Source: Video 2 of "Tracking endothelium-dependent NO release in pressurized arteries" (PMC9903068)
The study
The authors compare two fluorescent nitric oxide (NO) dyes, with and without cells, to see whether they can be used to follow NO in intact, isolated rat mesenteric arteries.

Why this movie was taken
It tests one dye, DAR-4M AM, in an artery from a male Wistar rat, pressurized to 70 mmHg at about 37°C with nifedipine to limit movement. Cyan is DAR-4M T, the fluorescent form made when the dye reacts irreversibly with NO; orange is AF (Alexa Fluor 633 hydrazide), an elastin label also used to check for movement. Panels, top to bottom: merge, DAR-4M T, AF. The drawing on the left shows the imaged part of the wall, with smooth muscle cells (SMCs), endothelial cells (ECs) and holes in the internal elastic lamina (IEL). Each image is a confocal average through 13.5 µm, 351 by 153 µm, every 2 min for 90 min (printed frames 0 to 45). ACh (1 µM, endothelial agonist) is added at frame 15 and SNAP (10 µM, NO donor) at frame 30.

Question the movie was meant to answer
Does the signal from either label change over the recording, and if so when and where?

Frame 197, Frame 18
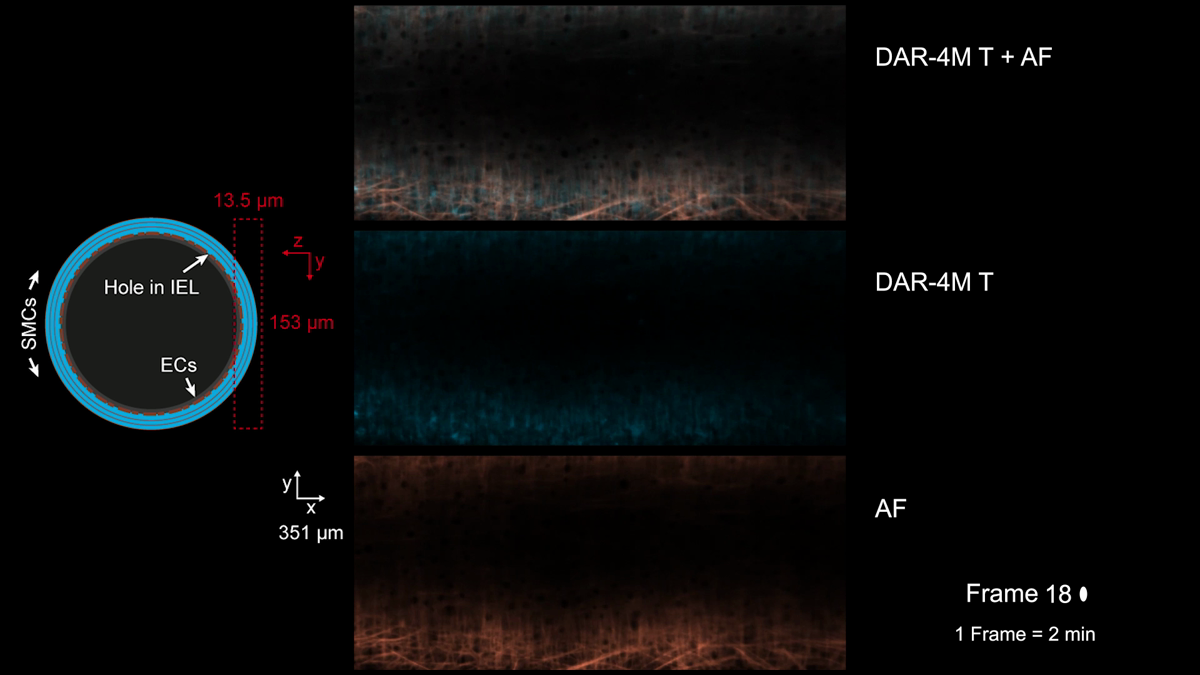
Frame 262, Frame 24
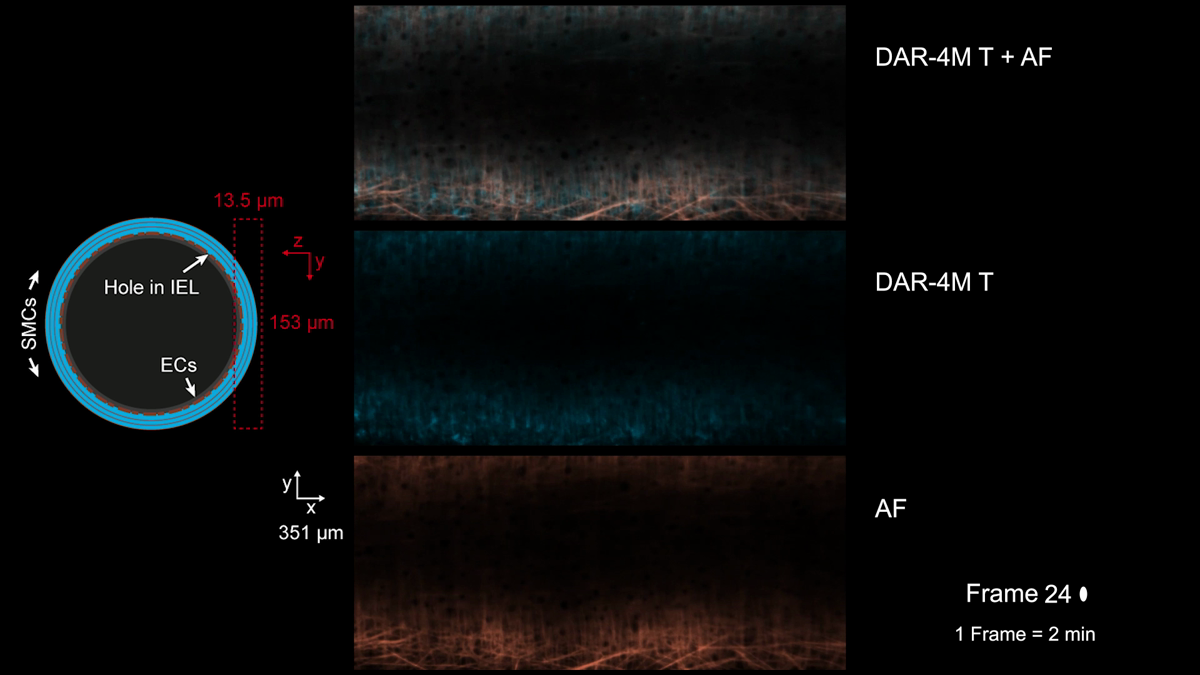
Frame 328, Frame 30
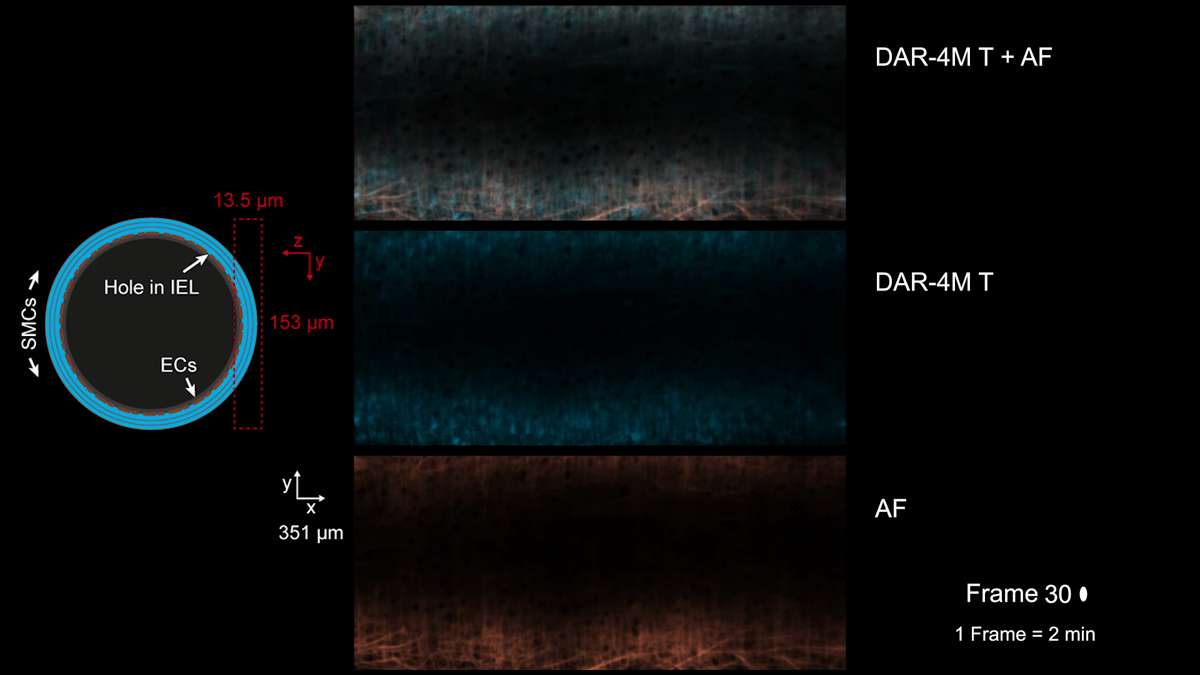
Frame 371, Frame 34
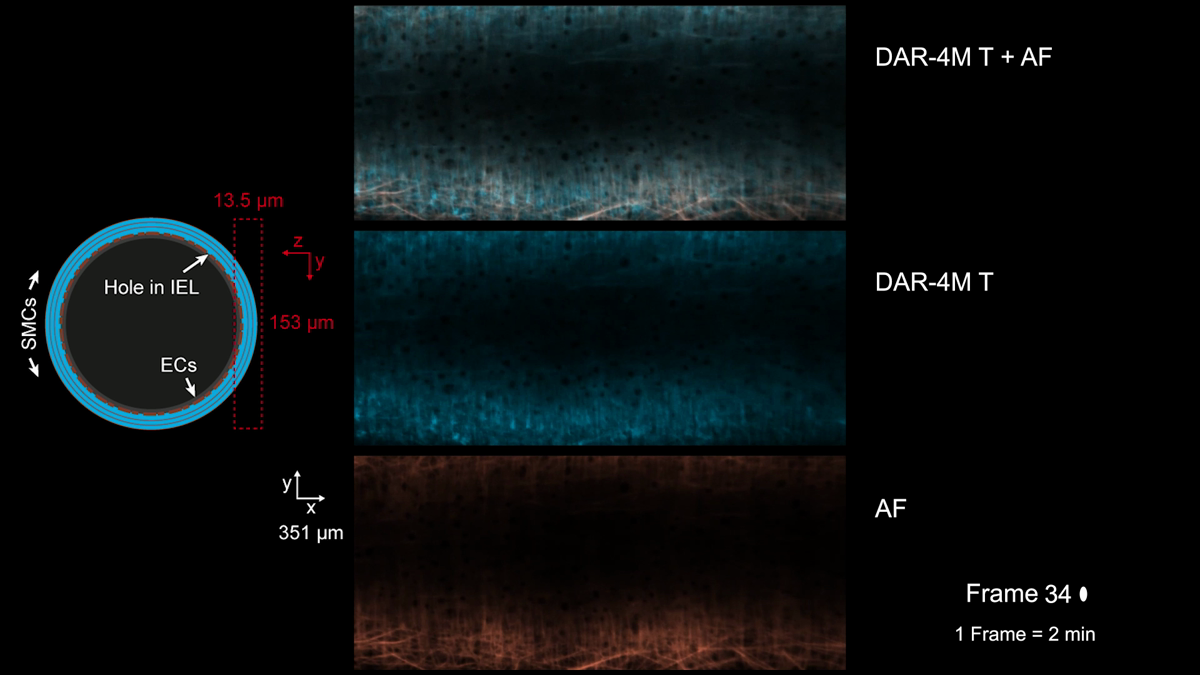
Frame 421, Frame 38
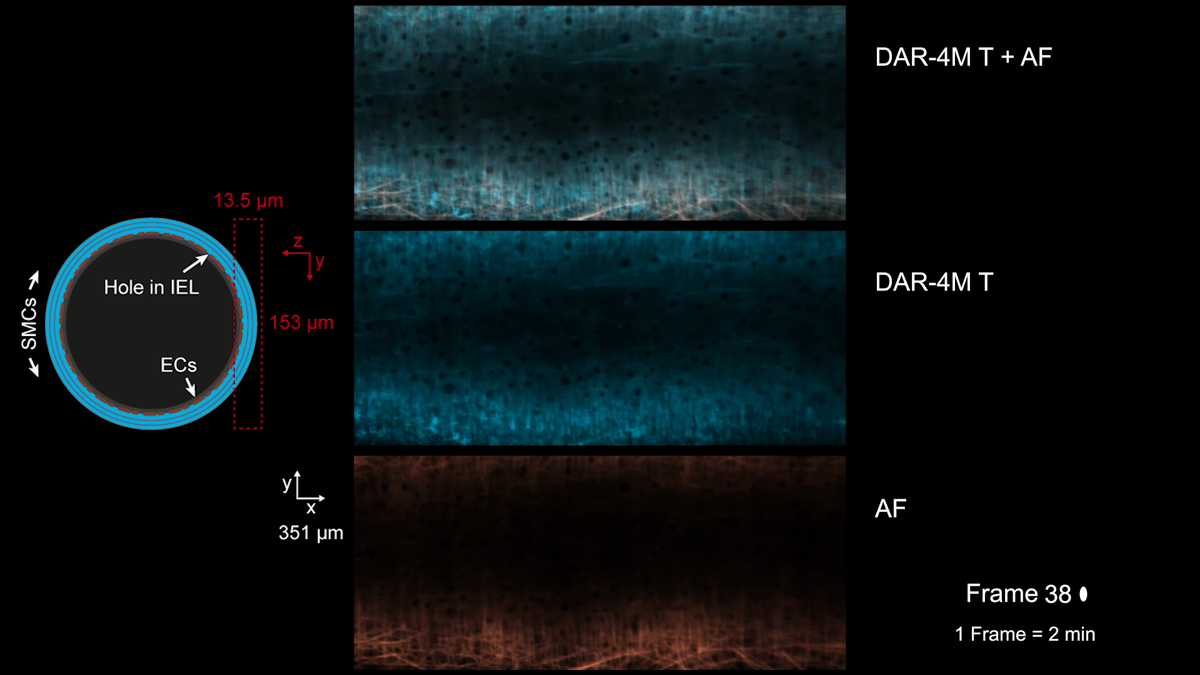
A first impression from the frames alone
DAR-4M T steepens only 12-14 minutes after ACh. Seen: the slow rise does not change pace when ACh is added at clock frame 15, then steepens from about clock frame 21-22 and continues to 30. Established: endothelial Ca2+ and eNOS respond to ACh within seconds to minutes, so irreversible accumulation should change slope early. Inference: the delay needs something more, such as a threshold in the oxidation of NO, consumption of an intracellular scavenger or antioxidant that competes for the reactive species, or oxidation unrelated to ACh that accelerates with time. Depletion of a competitor such as ascorbate or glutathione would produce a lag followed by faster labelling, and would make the dye a redox reporter as much as an NO reporter.

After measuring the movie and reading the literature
Artery nitric-oxide dye brightens faster after a delay
In one artery a nitric oxide dye kept its slow pace when acetylcholine was added and sped up about 12 to 18 minutes later, but the paper already plots this curve, its seven-artery average shows no such lag, and the cause was not tested.

Untested first: the cause. The test that would decide it, single-artery traces with ACh given at different times beside time controls, is not available. Everything seen in pixels comes from one artery (1 of 1 DAR-4M movie).

What is seen: the DAR-4M signal dips, starts a slow rise near clock frame 8, shows no detected change of pace at ACh (frame 15), and steepens near frame 21-23. The knee is 21.5 in raw data and 23.25 after division by the elastin label, so the delay is 12 to 18 minutes. It survives elastin as a covariate and removal of the frames where elastin dips. Display scaling is near-linear and nothing saturates.

What counts against a sharp, edge-specific bend: elastin is lowest at frame 22 and partly recovers, and correction cuts the steepening from about fivefold to about twofold. In three of five bands a smooth exponential does as well as the hinge or better. All five bands steepen, and the fractional change is largest in the dim mid-field. The raw test at ACh would miss a modest change.

Does it generalise? The plotted mean of seven ACh arteries is above zero by 2 minutes and nearly straight to 30. Its fitted knee lies 5 minutes before ACh, so the fit marks recovery from the early dip and does not prove prompt ACh action; it does speak against a common 12-18 minute lag. The no-ACh mean (n=5) pauses and then steepens mildly, but barely better than a straight line, and its slope before time zero was as high. ACh and control did not differ significantly. The one en face trace rises slightly from the first minutes and flattens by about 18, with no late acceleration. The Cu2FL2E movie does not steepen late, but that dye is unresponsive.

My best guess, about even odds, is accumulation that accelerates slowly and is not timed by ACh. A late ACh response in a static bath is the main rival. Scavenger depletion is chemically possible, but nothing measured here bears on it, and the mean argues against it as a general rule.

The curve is already printed in Fig 7B-D, bend included, though the text calls it a constant, gradual increase. What is left is a name and a timing for one artery's bend: real, low interest.

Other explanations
1. Late ACh-driven NO signal in this artery (static bath, ACh reaching the endothelium from outside, slow indirect dye): about 28%. For: static gassed bath; 30-min rise is lower with L-NAME+ACh than with ACh (p=0.017). Against: 12-18 min is long; the ACh mean shows no such lag. L-NAME says nothing about timing.
2. Antioxidant or scavenger depletion, or oxidation threshold: about 5%. For: the dye reacts with oxidised NO equivalents; this dye class suffers ascorbate/dehydroascorbate interference and responds slowly. Against: no lag in the ACh mean; no redox measurement anywhere here.
3. Mainly focus, drift or bleaching: about 10%. For: AF minimum at frame 22, slope ratio falling from about 5 to 2 after correction. Against: knee survives ratio, AF covariate and removal of frames 21-23; DAR rises 45% from 21-23 to 28-30 and the ratio still 35%.
4. Cell deterioration or light-driven dye oxidation: about 6%, untested.
5. Display scaling or clipping: about 1%.

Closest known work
PMC9903068 (opened; source): nearest; same recording with the curve plotted. Left unreported: only a name and a timing for the bend.
PMC4429116 (passages opened): DAF-2 in endothelial microchannels, reads slope of irreversible dye signal as NO production rate and shows it changing during ATP exposure (images at 10 min). Same logic; different dye, cells, agonist, and dye present throughout.
PMC5848605 (passages opened): o-phenylenediamine NO dyes suffer ascorbate/dehydroascorbate interference and slow response (commonly more than 5 min). General caveat; no artery and no lag test.
PMC8838662 (passages opened): DAF-2 binding of NO is slower at low concentrations; no ACh or scavenger-lag test.
PMC8148321, PMC6155585 (openings only): N2O3 as the analyte; DAF-FM microplate assay of vascular NO.

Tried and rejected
First band measurement (x 384-900) took in label text; redone at 358-842. First Video1 run failed for memory, redone. Slope change at frame 15: none detected. My earlier draft said the knee fit finds a prompt change in the ACh mean; its knee is at -5 min, before ACh, so that statement is withdrawn. The slope test does detect the SNAP-sized change by eye and slope (0.74 to 3.8), but no smaller positive case was run. Video1 ratio had a slope change at frame 12, with no late steepening; its raw hinge is only 2 AIC better than a line and slows. Clipping rejected. Pure AF-linked drift not enough. Exponential: worse for whole field, equal or better in 3 of 5 bands within 1.3 AICc. My earlier reading of Fig 10C as near 1.0 for 15 min was corrected after zooming. Six searches turned up no paper testing a scavenger lag in ACh-stimulated arteries; this is not proof that none exists.

